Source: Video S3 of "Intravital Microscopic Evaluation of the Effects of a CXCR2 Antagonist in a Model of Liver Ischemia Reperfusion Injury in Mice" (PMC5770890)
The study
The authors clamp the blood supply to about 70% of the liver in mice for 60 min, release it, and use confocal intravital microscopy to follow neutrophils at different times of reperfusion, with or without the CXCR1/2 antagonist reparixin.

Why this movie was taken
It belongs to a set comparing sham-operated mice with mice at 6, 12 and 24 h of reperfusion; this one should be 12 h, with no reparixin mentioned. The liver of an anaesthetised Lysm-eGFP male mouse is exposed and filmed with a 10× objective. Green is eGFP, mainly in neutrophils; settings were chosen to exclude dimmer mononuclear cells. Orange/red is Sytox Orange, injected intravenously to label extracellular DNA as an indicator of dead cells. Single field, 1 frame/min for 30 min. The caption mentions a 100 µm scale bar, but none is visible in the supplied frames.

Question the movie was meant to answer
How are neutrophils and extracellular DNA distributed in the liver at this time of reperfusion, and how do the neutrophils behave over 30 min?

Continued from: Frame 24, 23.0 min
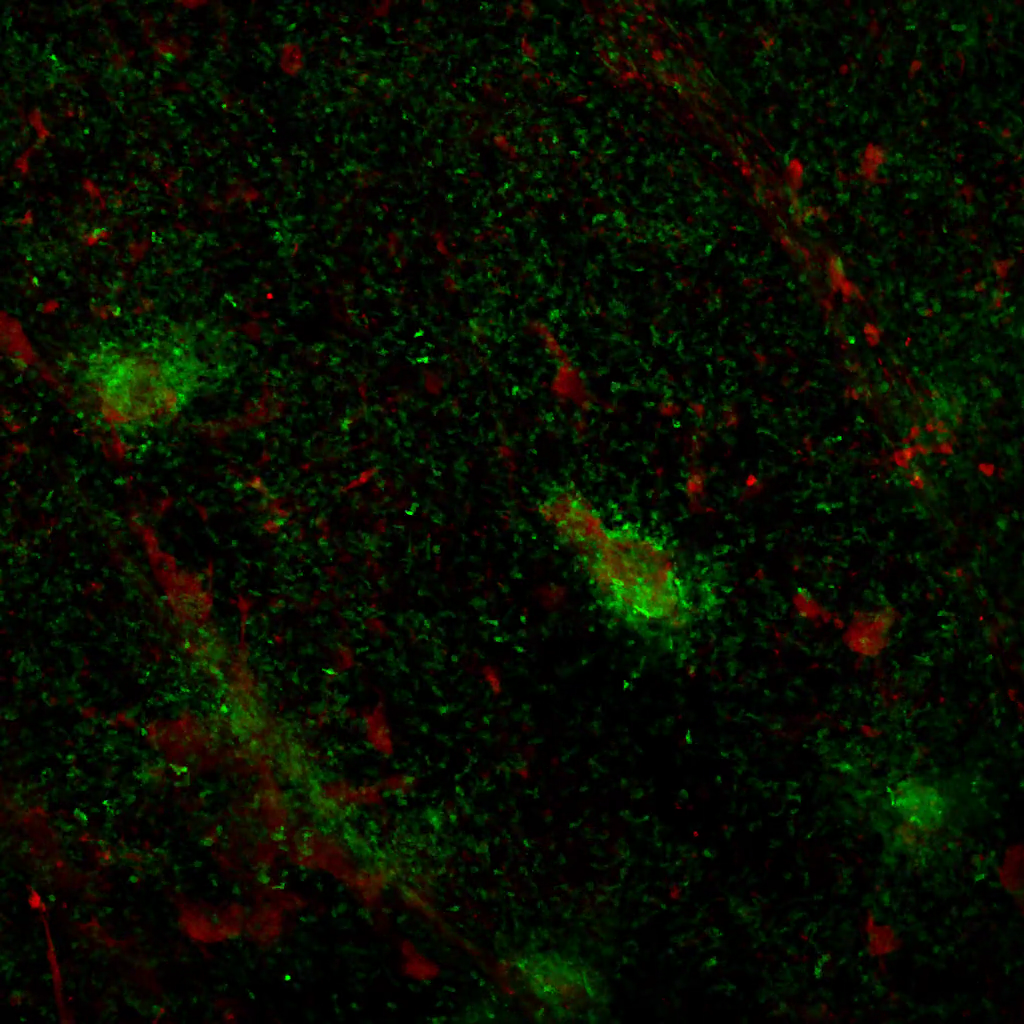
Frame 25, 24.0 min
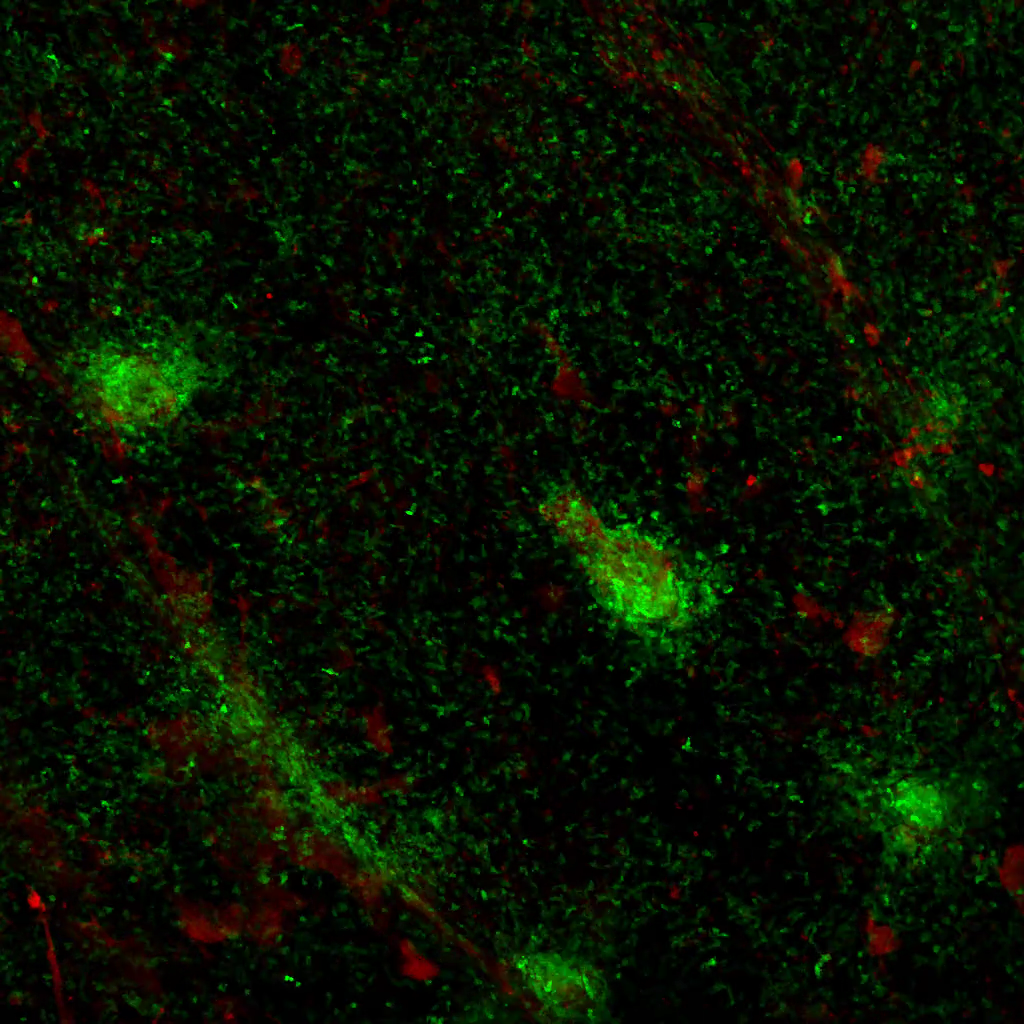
The neutrophil foci look suddenly denser, but this is probably not recruitment. Within one minute eGFP strengthens by a third to two-thirds in every focus and along the vessel-associated band. Sytox weakens by up to about a quarter over some patches, hardly changes over others and rises in two foci, so its fixed pattern comes closer to the one seen at the start. Cells converging on one injury could not brighten such widely separated sites together, and exposed DNA is unlikely to be cleared at some places and added at others in a minute; a depth shift that undoes much of the earlier slow drift explains both. It also weakens the idea that neutrophils were leaving or dying in the central focus's core, since eGFP there returns just as quickly.

In the neutrophil-poor tissue, the crawler moves less than a cell length and becomes branched, as if probing or turning. The bright cell just outside the focus is now stretched back toward the focus edge, so it probably remains attached. The neutrophil that crossed the smaller Sytox patch lies just beyond it, and a separate spot of eGFP overlaps the patch's opposite edge, probably a second cell in contact. The stop-and-go cell remains in place.

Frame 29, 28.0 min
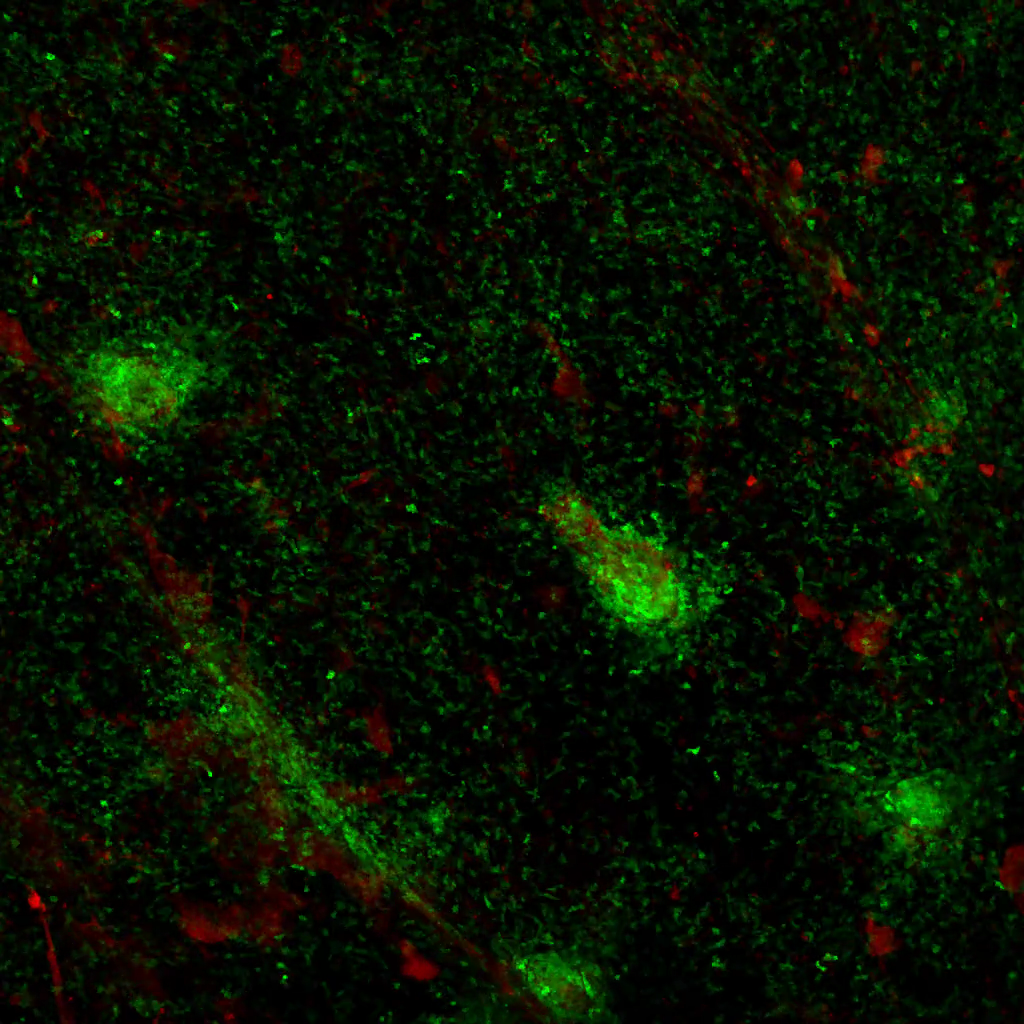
Neutrophils are making local, mostly slow moves while the larger groups hold steady. In the neutrophil-poor tissue, the former crawler stays visible each minute but covers only about a cell length in four minutes. It goes from branched to a longer, narrow shape, so it is still active, probably probing or re-polarising in its sinusoid. Just outside the central focus, a bright neutrophil stays in place while lengthening and rounding up, as expected of a cell adherent but not immobile.

Two neutrophils are moving away from the smaller Sytox patch, on opposite sides and each by about one and a half cell lengths. One, probably the cell that had crossed the patch, becomes club-shaped, with its thin end pointing back toward the patch edge. Since the cell advances away from the patch, the thin end looks like a trailing tail rather than a probe. Both contacts with dead material were thus temporary; no uptake is visible, and no swarm forms here or at the large patch.

The foci keep the brightness gained at 24 min without growing further, which fits a lasting depth shift better than ongoing recruitment. Sytox patches keep their shapes, so the exposed DNA is still not visibly cleared.

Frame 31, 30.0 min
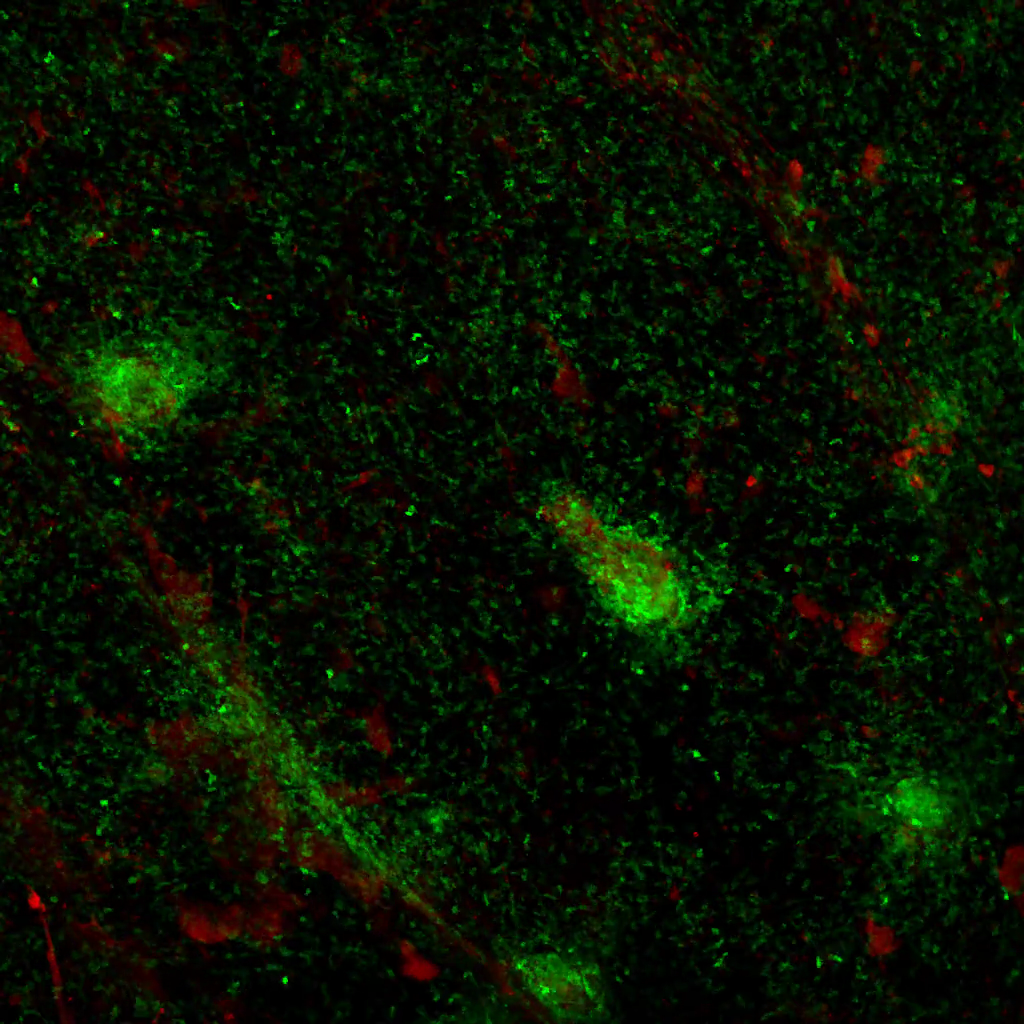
Local movement and shape change continue, with no sign that the neutrophil groups are growing. The club-shaped neutrophil moves about another cell length away from the smaller Sytox patch and is compact by 30 min, having drawn in its trailing end; the second cell leaving that patch also edges farther off. No uptake is visible and the patch is unchanged. In the neutrophil-poor tissue, the former crawler barely travels and becomes shorter, so its migration has nearly stalled, about twelve cell lengths from the focus edge it left. A smaller bright neighbour stays put, as does the stop-and-go cell.

Over 30 minutes, the foci and vessel-associated band hold their positions while cells crawl, pause or leave. This fits established accumulation, with retention or balanced turnover, better than fresh swarming. In the companion movie filed as 6 h, by contrast, a dense focus condenses from scattered cells within about 15 minutes. Exposed DNA persists, and the large patch still lacks a swarm, so DNA alone does not explain where neutrophils gather. The companion sham movie shows only sparse single neutrophils and no foci, so the accumulation follows injury; without reparixin footage, CXCR2's role cannot be judged.

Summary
After ischaemia, reperfusion injures hepatocytes and sinusoids. Dying cells expose DNA and danger signals, and chemokines, partly through CXCR2, draw in neutrophils that may clear debris or add damage. Here the inflammation is already established at 0 min: neutrophils are scattered through the parenchyma and packed into compact foci and a vessel-associated band, while Sytox marks patchy death. Over 30 min these groups hold their positions while single cells crawl, pause or change shape. One neutrophil separates from the central focus at 4 min, crawls outward at nearly a cell length per minute until about 14 min, turns, slows, and has nearly stalled by 30 min, about twelve cell lengths from the edge. Another leaves the margin of the large Sytox patch, crosses a smaller patch at 21–23 min and moves on. A third creeps, stops and is joined by a neighbour. Contacts with exposed DNA show no visible uptake and start no swarm. The foci lose a third to a half of their eGFP by 22 min and largely regain it together at 24 min, probably through depth drift and its reversal. Established accumulation, by retention or balanced turnover, fits best.

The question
This movie answers the question partly. Distribution is clear for this one field: neutrophils are both dispersed and clustered, and exposed DNA is patchy, lying along vessel-like tracks and inside some foci. Overlap is incomplete: the central focus packs neutrophils around and over its Sytox core, whereas the large patch carries hardly more eGFP than the tissue around it (10 and 18 min). For behaviour, the 4–24 min frames show crawling, turning and exit from a focus, and the first and last frames show stable groups. One-minute sampling misses fast cells and cannot measure overall entry or exit, and focus changes limit intensity comparisons. The companion sham movie has sparse neutrophils and no foci; the one filed as 6 h shows a focus forming, which is not seen here. The reperfusion time is inferred, each condition is one field, and without reparixin CXCR2 dependence cannot be judged.

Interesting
1. Neutrophils crowd some Sytox-positive areas but pass others by; one crawls from the large patch over a smaller one and leaves both. The dead sites may differ in age, chemokine display or access from blood. Other work ranks formyl peptides from damaged mitochondria above CXCL2 as guidance cues (reviewed in PMC6213769), so DNA may mark death without being the attractant. I am fairly sure of the contrast, not its cause. Earlier filming, CXCL1/CXCL2 staining, formyl-peptide-receptor blockade and small laser injuries with or without reparixin could test it.

2. Tissue between the central focus and the focus nearest the large Sytox patch holds few neutrophils throughout, yet at least two crawl steadily across it, away from the central focus. Its sinusoids may be poorly perfused, through which neutrophils can still crawl (PMC6213769), or its cells may have moved elsewhere; depth contributes, since eGFP there rises at 24 min. I am moderately sure of the pattern. Fluorescent dextran, a sinusoidal endothelial marker and z-stacks would help. Poor perfusion could also hide death from intravenous Sytox.

3. Sytox forms fine parallel streaks along the second vessel-like track. They could be dead endothelial cells, neutrophil extracellular traps or dye binding to the vessel wall. My confidence in any one is low. Citrullinated histone and elastase staining, CD31 and DNase treatment could separate them.

